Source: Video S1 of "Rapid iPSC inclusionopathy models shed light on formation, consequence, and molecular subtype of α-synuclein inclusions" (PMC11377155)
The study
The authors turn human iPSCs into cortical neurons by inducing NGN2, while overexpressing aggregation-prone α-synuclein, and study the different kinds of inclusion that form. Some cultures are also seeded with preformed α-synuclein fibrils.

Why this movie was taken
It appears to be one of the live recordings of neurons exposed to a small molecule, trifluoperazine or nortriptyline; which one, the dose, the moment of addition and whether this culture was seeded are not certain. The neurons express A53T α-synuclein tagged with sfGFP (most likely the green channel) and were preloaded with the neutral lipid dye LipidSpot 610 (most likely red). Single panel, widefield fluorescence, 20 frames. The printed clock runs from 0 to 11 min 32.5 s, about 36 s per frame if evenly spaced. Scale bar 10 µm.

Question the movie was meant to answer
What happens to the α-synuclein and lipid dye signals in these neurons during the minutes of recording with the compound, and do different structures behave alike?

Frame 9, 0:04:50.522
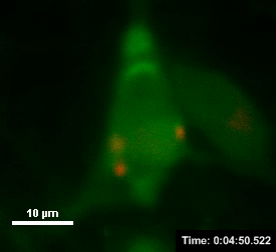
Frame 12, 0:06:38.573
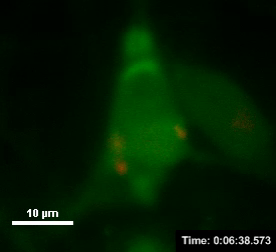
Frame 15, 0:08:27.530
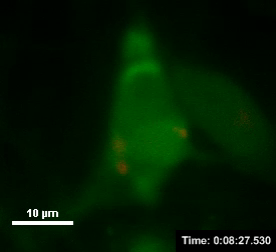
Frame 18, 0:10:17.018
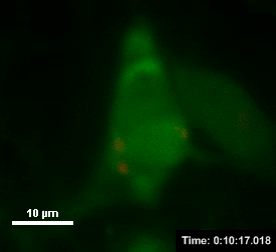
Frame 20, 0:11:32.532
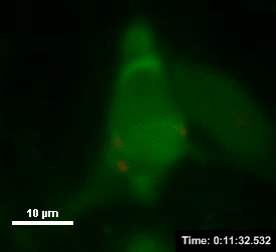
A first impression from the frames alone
A smooth α-synuclein-rich oval emerges where the diffuse LipidSpot staining disappears. Seen: at the start this region is a weakly LipidSpot-stained oval whose α-synuclein-sfGFP hardly stands out. As the dye fades to nothing, a rounded α-synuclein domain of roughly the same extent becomes distinct, clearest in the last third. Its middle loses only about 16% of its α-synuclein signal, against about a third or more at the poles and flanks (earlier notes). Inference: (a) a membrane-rich α-synuclein assembly loses dye but keeps protein; (b) protein released elsewhere gathers there; (c) LipidSpot 610 absorbs part of sfGFP emission when close to it, so dye loss unquenches sfGFP and hides bleaching; (d) focus drifts toward a thicker or deeper compartment, possibly even the nucleus, since which rounded zone is nucleus is only assumed. The relative rise is the least expected protein change here. Against (c), α-synuclein dims more, not less, at the compact dye-rich bodies, although dye bleed-through there could mask unquenching.

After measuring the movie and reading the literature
Oval only looks new because its surroundings dim
In the one cell filmed, the smooth α-synuclein oval was already there at the start and stands out later mainly because bright deposits beside it fade, while the whole cell body, including parts without lipid dye, keeps more signal than bleaching would predict.

Limits first: this is one cell in one movie, without vehicle movie, z-stack, nuclear stain or FRAP, so no cause can be tested. The one comparable movie, MMC8, does not repeat the effect.

The first reader saw a smooth α-synuclein oval come out as LipidSpot faded. Part holds. The oval keeps about 85% of its starting green, against about 60-65% at the poles, the left dye bodies and the strip beneath, so it looks more distinct. But it does not emerge. It is visible in green in frames 1-2 and plain by frames 4-6. Over the whole oval, its ratio to the dye-free upper soma is flat from frame 2 onward (1.007, range 0.990-1.044), and its edges do not sharpen significantly. What changes is the frame around it.

Some measurements go the other way. From frame 1 the ratio rises 7%, nearly all by frame 4, while the field is moving; the oval's left part climbs slowly throughout. Dye-bearing pixels keep slightly more green than dye-free ones, though retention falls as dye rises. A small oval-specific change is therefore not excluded.

Unquenching is unlikely. After frame 4 the dye keeps fading without a further rise, and in MMC8 green retention is 0.84-0.86 at every dye level.

A soma-wide effect remains. The oval and the dye-free soma gain alike after bleach correction (1.167, 1.160), while the poles fall to 0.79-0.84. The cell's total, relative to one neighbour, stays within about 8%. That would fit protein leaving deposits for the cell body. Against it, the soma gain is twice the measured pole loss and starts before the top pole fades, and the arc creeps upward. Focus or shape change remains a strong rival.

The source paper says that both drugs abolish lipid-rich inclusions within minutes. Figs 5A and S5F picture bright sfGFP patches gone and the soma smooth at 60 min, with patches kept in DMSO. Those figures plot inclusion counts, not green over time. Redistribution from inclusions to the soluble phase was proposed for another drug over days in PMC7432784.

Verdict: mostly an increase in contrast taken for an emergence, on top of a drug effect that the paper already pictures. Low interest.

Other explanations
(a) A special membrane-rich oval that loses dye but keeps protein: about 15%. For: red and green ovals overlap broadly (correlation 0.67-0.70); dye-bearing pixels keep slightly more green than dye-free ones (0.915-0.954 against 0.906); 7% rise over frames 1-4. Against: whole oval and dye-free soma gain alike (1.167, 1.160); dye also fades in the neighbour and MMC8, so dye loss is partly or wholly general and may be bleaching.

(c) Unquenching as dye fades: about 5%. For: the early 7% rise coincides with the fastest dye loss. Against: dye halves again and again after frame 4 with no further rise; among dye-bearing pixels retention falls with dye; in MMC8 retention is 0.858, 0.857, 0.849, 0.835, 0.845 from no dye to most dye. Bleed-through could mask a small effect.

(d) Focus or shape change as main cause of the soma-wide gain: about 40%. For: arc moves, poles change, gain exceeds pole loss, field moves early. Against: soma texture nearly steady, 0.0087 to 0.0080; oval edge sharpness without trend; neighbour edge gradient dips (0.049 to 0.034) and recovers. Not excluded without a z-stack.

(e) Uneven bleaching between the neighbour and this cell: not excluded (one neighbour), though unlike structures in MMC8 bleach alike.

(f) The oval is the nucleus: undecided, no nuclear stain.

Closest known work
NEAREST: PMC11377155 (source, opened): same cells and drugs; Figs 5A and S5F picture patches lost and a smooth bright soma at 60 min. Left as new: only the minute-scale course of green in one cell and its rough balance, untested for cause.
PMC7432784 (opened): αS-3K:YFP imaging under the SCD inhibitor MF-438 'consistent with αS redistribution from inclusions to the soluble phase of the cell'. Same idea; differs in drug, cells, mutant and time (96 h). Trifluoperazine and nortriptyline tested there for growth.
PMC9294123 (opened): SCD inhibitor YTX-7739 reduces αSyn-3K-YFP inclusions in iCell GlutaNeurons over 7 days; differs in drug and timescale.
PMC2868057 (opened): FRAP of Syn-GFP in mouse terminals, recovery half-time about 2 min; makes exchange within minutes plausible; no drug or lipid.
PMC9736441 (search result only): nuclear aSyn inclusions; relevant only if the oval were nucleus.

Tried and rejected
Oval/soma rise: flat from frame 2 by whole masks, but up 7% from frame 1 and up at the left part, and down against a small upper box. Edge sharpening: no significant trend. Quenching: no retention rise with dye in MMC8; mixed here (dye-bearing pixels slightly above dye-free, yet falling with dye). Mass balance: total within about 8%, but gain twice the pole loss. Dye-decay fits: offsets ill-determined for the left bodies, no claim made. Neurite and arc ROIs not used, since they move. Not runnable: z-stack, FRAP, vehicle movie, nuclear stain. Searches found no closer paper.

